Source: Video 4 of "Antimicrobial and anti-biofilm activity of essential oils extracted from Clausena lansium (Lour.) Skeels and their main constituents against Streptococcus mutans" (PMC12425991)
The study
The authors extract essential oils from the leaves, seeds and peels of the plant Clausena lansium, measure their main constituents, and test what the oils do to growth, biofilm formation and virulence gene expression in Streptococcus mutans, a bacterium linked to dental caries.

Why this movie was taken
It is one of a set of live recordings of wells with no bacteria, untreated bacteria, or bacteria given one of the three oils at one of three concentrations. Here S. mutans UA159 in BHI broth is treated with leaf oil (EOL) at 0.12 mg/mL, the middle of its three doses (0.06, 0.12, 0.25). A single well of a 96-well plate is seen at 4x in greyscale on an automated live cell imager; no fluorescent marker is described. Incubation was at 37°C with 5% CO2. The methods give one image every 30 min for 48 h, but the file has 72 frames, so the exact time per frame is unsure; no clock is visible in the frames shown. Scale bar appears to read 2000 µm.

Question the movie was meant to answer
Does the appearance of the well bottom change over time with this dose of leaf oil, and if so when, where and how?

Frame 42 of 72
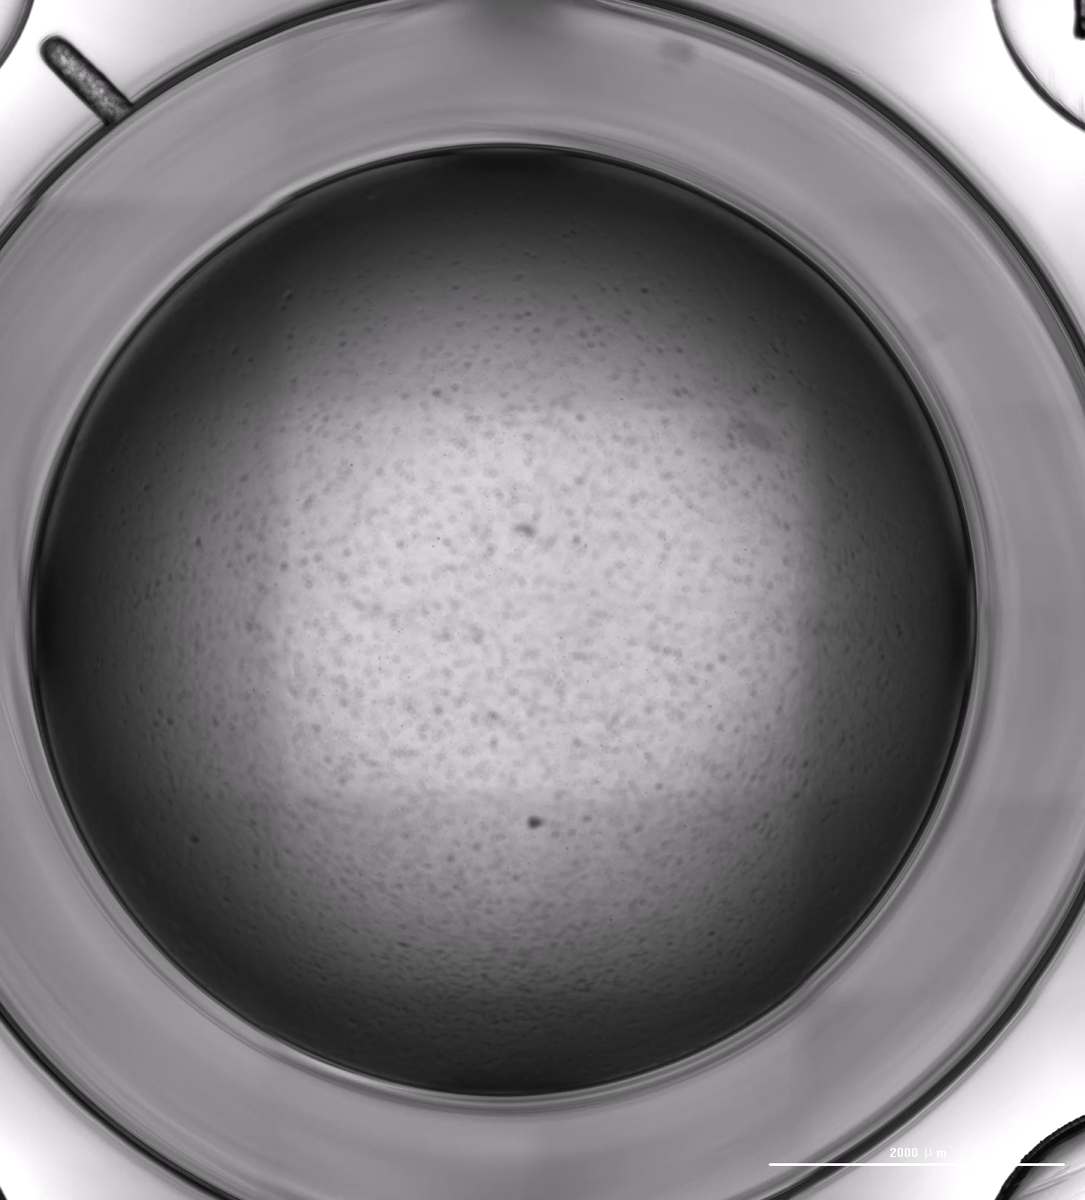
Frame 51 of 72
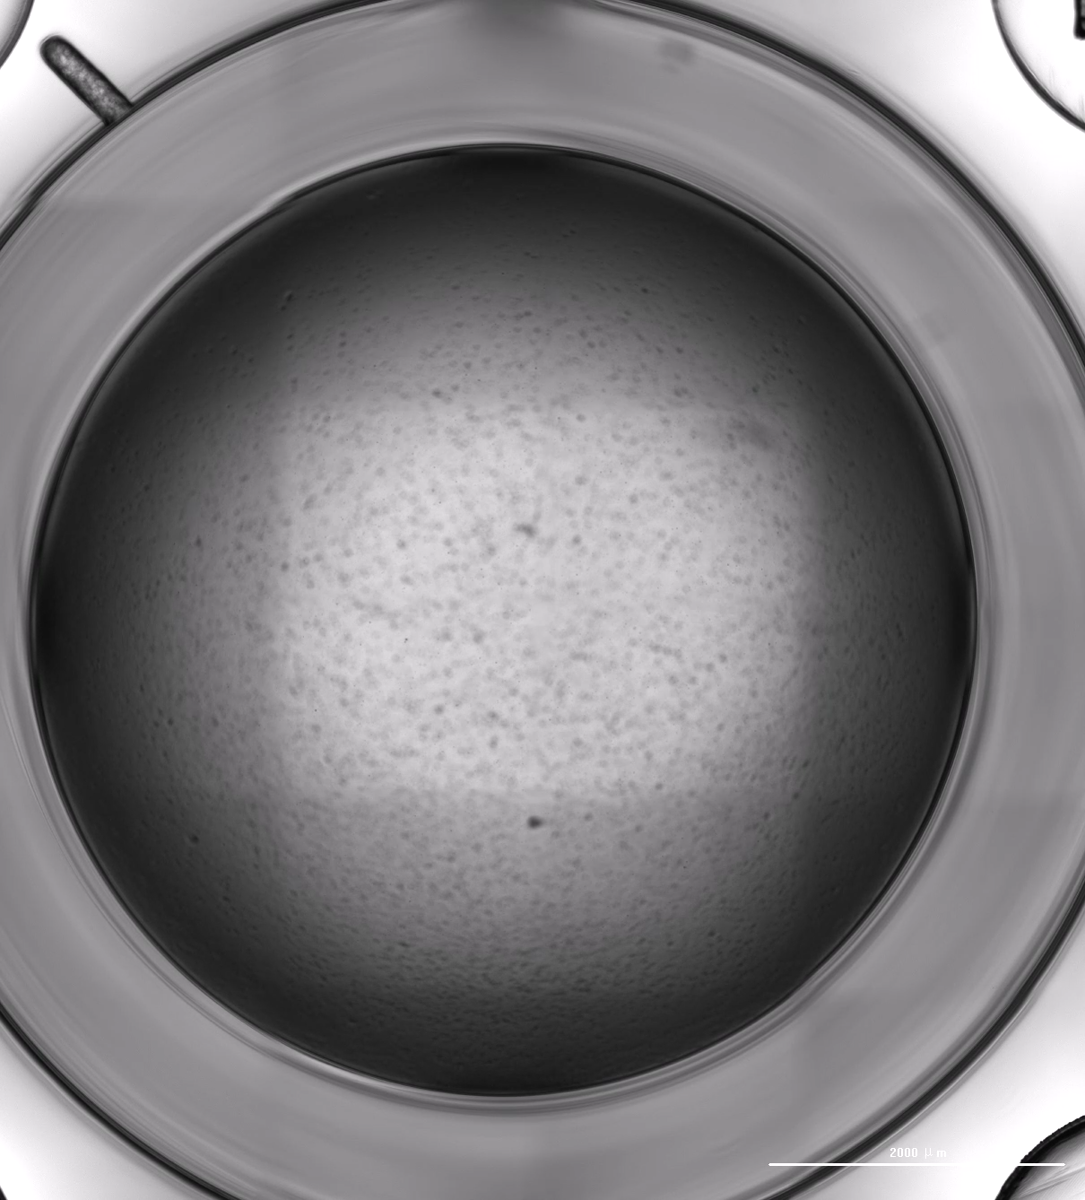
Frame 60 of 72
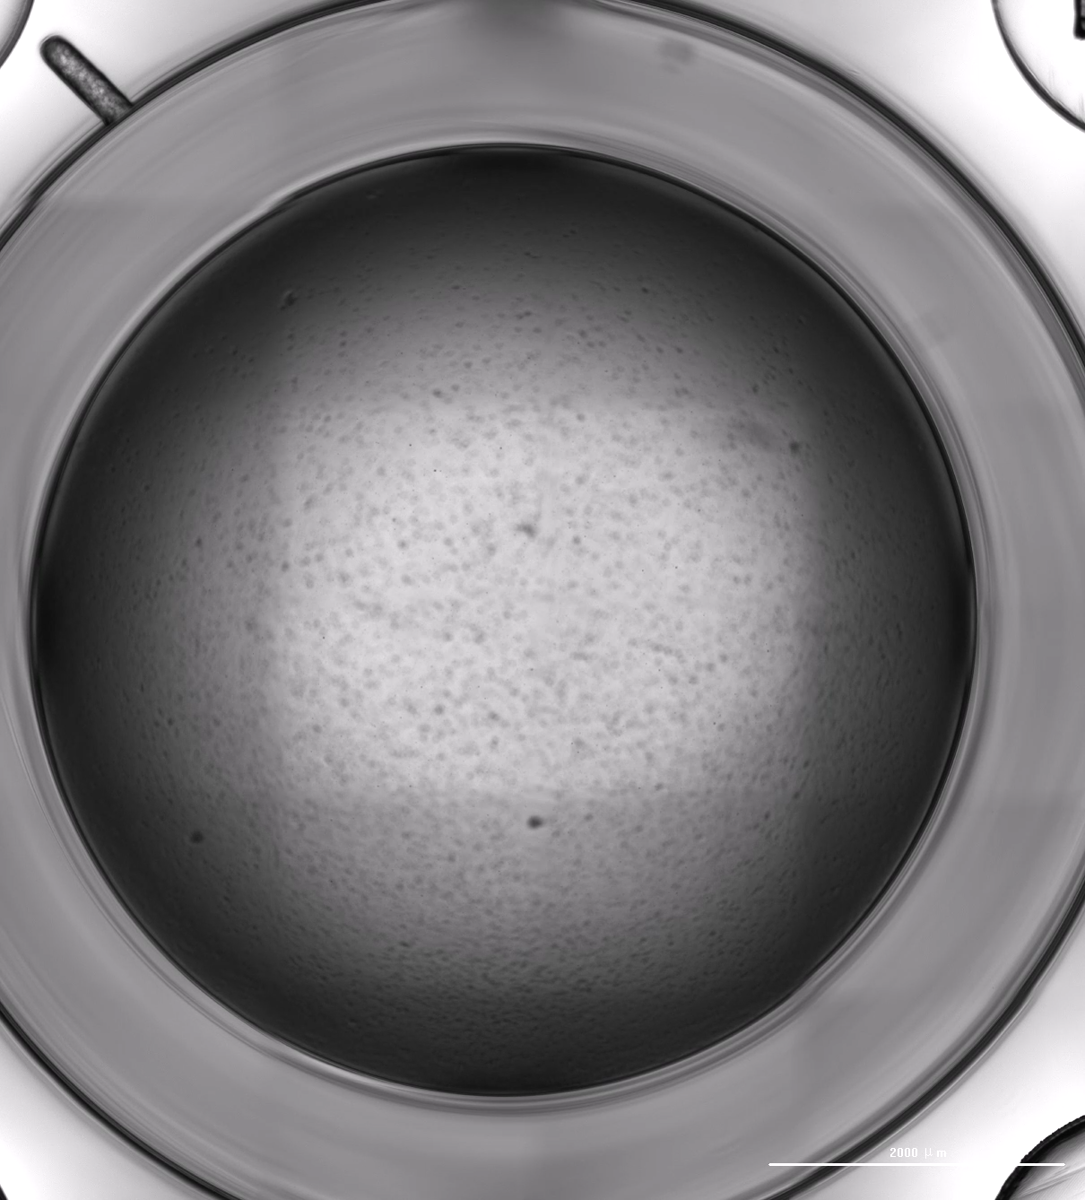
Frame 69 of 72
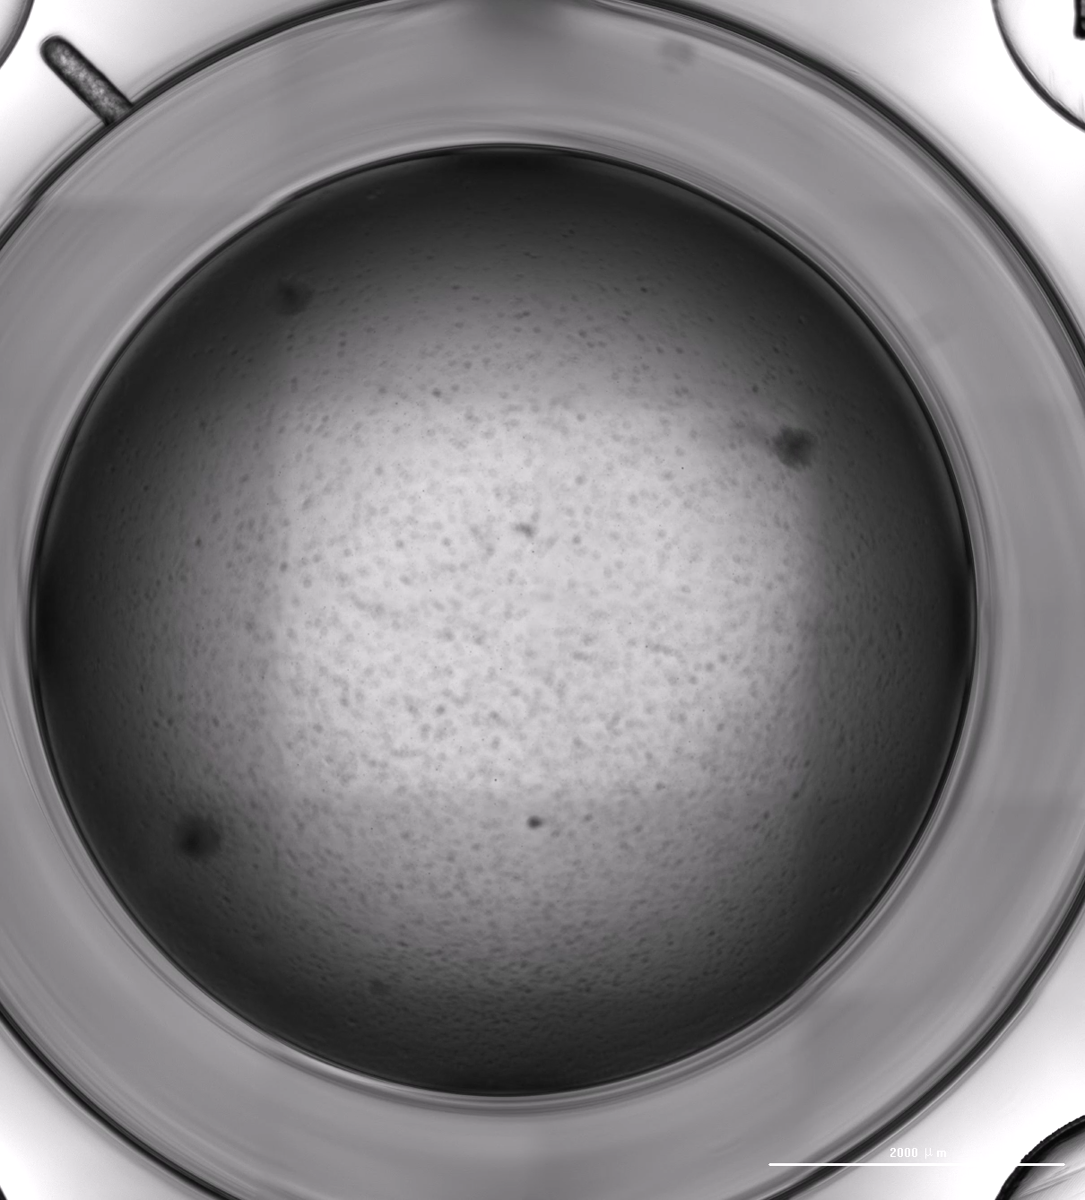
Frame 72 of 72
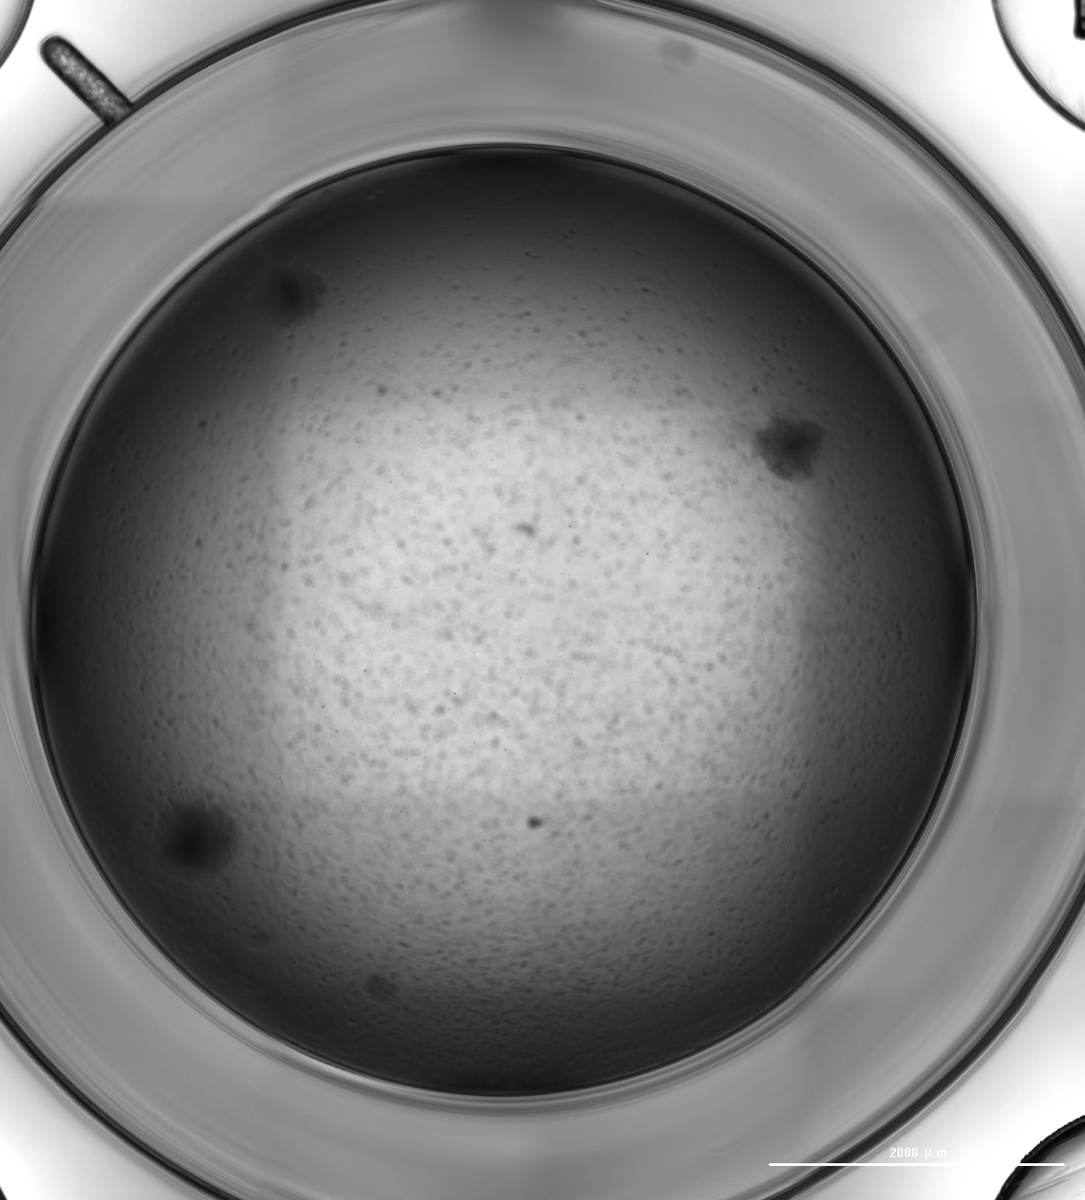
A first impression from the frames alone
Outgrowth stays in compact lobed clumps with no clouding; clumped S. mutans and a filamentous contaminant are both open. Seen: the bodies have dark cores with fuzzy, lobed edges, widen mostly 10-20% per frame, and the centre stays clear to the end. Known: UA159 usually clouds broth, as in the untreated well, and mould or other contaminants can form fuzzy discrete colonies in liquid. Inference: either the oil changed chain separation, the envelope or adhesion so that daughter cells do not disperse, or the bodies are another organism. The controls do not settle this. The series as described has no well with oil but no bacteria, so an oil-borne contaminant is untested, and a contaminant of the inoculum would be hidden in the opaque untreated well. More and earlier bodies at half the dose fits release from inhibition for either organism.

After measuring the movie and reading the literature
Bacteria under plant oil regrow as clumps
In wells of tooth-decay bacteria given a plant oil at doses that slow but do not fully kill them, growth returned late as compact spreading clumps; in this movie the broth between them stayed clear, and in one other well most clumps later broke down, which suggests clumped bacteria rather than mould, although nobody identified the organism.

No test that would name the organism was done, and none can be run on 4x brightfield movies; what follows about identity is inference.

Seen: untreated S. mutans turns its well opaque within about ten frames. With leaf oil at MIC the well keeps a clear, speckled floor until 4 bodies swell from frames 52-58, reaching up to 84 px (about 0.57 mm) with lobed edges and dark cores. Three of the 4 grow exponentially, optical mass doubling every 1.7-2.3 frames. Broth outside them does not darken (131.7 to 135.0). The observation is confirmed. The pause at frames 66-67 is a repeated frame found in all 6 movies decoded.

Bacteria or contaminant? The first reader left both open. The other wells tilt this. Clumps appear in 6 of 6 sub-lethal wells over three oils, 3 of them judged from Figure 2 only, and in no MBC or blank well. In Video 11, peel oil at half MIC, up to 161 objects grow with the whole speck field, then 47 of 53 larger clumps lose over half their footprint, and all 53 become paler, while the medium clouds. Mycelium would not be expected to do this; bacterial aggregates could. Against this, 0 of 20 clumps shrink in Video 5, the same leaf oil at half dose, and 0 of 4 here, so the best evidence comes from one well with another oil. A halo remains at only 32 of 53 Video 11 sites. Only 2 of the 4 bodies here start from a distinctly dark early speck. I put S. mutans at about 80%, another contaminant 10%, mould 6%.

Cause untested: UA159 normally grows as a suspension in BHI; its mecA mutant makes spherical masses in clear broth, and sub-MIC triclosan aggregates the species. Clumping after stress is therefore a known kind of behaviour. Sparse survivors building colonies on an unshaken floor explain it as well as an oil-induced change in adhesion or chain separation. The many starting sites at half dose make independent mutants less likely.

The source prints the clumps in Figure 2 but describes only delayed, dose-dependent biofilm inhibition. My limited searches found no matching time course. What remains new is that time course alone. Practical caution: this well looks inhibited at a 16-24 h MIC reading but shows outgrowth by 48 h. Gram stain, streaking and 16S/ITS of picked clumps, with oil-only wells and regrowth without oil, would decide.

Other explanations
1. Another contaminant (yeast or bacterium) carried by inoculum or plate, about 10%: could look identical and break up too, and the opaque untreated well would hide it; needs to recur in 6 of 6 sub-MBC wells. 2. Filamentous fungus, about 6%: lobed fuzzy edges in the 2 enlarged bodies and the stable clumps of Video 5 (0 of 20 shrink) fit; the breakdown of 47 of 53 clumps in Video 11 does not. 3. Oil-borne contaminant, about 2%: fewer clumps with more oil and separately distilled oils are against; no oil-only well exists. 4. Oil or precipitate, about 2%: exponential late growth and absence at the highest dose are against. Within the S. mutans reading, untested: plain colony building by sparse survivors on an unstirred floor (about 45%); oil-induced adhesion or chain-separation change (about 40%); heritable clumping mutants (about 15%, since about 49 and 160 sites start at half MIC).

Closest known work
Nearest: PMC6141683 (opened, keyword passages): an S. mutans mecA mutant grows in BHI as spherical clumps leaving clear broth, whereas UA159 is a homogeneous suspension (doubling 3.1 h against 1.6 h). Same look, genetic cause. PMC3923858 (opened, passages): 1/2 and 1/4 MIC triclosan turns short chains of S. mutans into aggregates and microcolonies on plastic; same species and sub-MIC aggregation, but endpoint SEM. PMC7070081 (opened, passages): about 40% of S. mutans colonisers grow into microcolonies, in 1% sucrose without drug. PMC9942419 (opened, passages): oregano oil on S. mutans, no clumps in passages returned. PMC6479355 (opened, passages): C. lansium leaf and peel oils on Candida. PMC12425991 (source): prints clumps without comment. Left as new: only the time course, i.e. late exponential clump growth in clear broth under wampee oil and, in 1 well, breakdown of 47 of 53 clumps.

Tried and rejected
Growth rate as a species test: does not separate S. mutans from yeast or mould. All bodies from large early specks: holds for LL and UL, fails for UR and bottom; Video 5 sites only mildly enriched (median rank 0.81, 41% above the 90th percentile at frame 20), Video 11 strongly (0.96 at frame 10). Every clump leaves a halo: rejected, 32 of 53. Specks as proof of bacteria: weak; speck counts are far lower at MBC and blank (128-373) than in the MIC well (about 1,900), but specks were not identified and the untreated count is unreliable once opaque. The automatic detector found 6 objects at frame 66 where 4 are real, so hand-named sites were used. 'Objects' in the blank are a smooth brightness change, not bodies. Video 5 centre median falls 229 -> 203 late, mostly clump coverage; its 90th percentile stays 235-240. Biggest Video 5 clump doubles in about 2.7-3 frames, slower than the main bodies despite less oil, which does not fit a simple dose effect on growth rate.

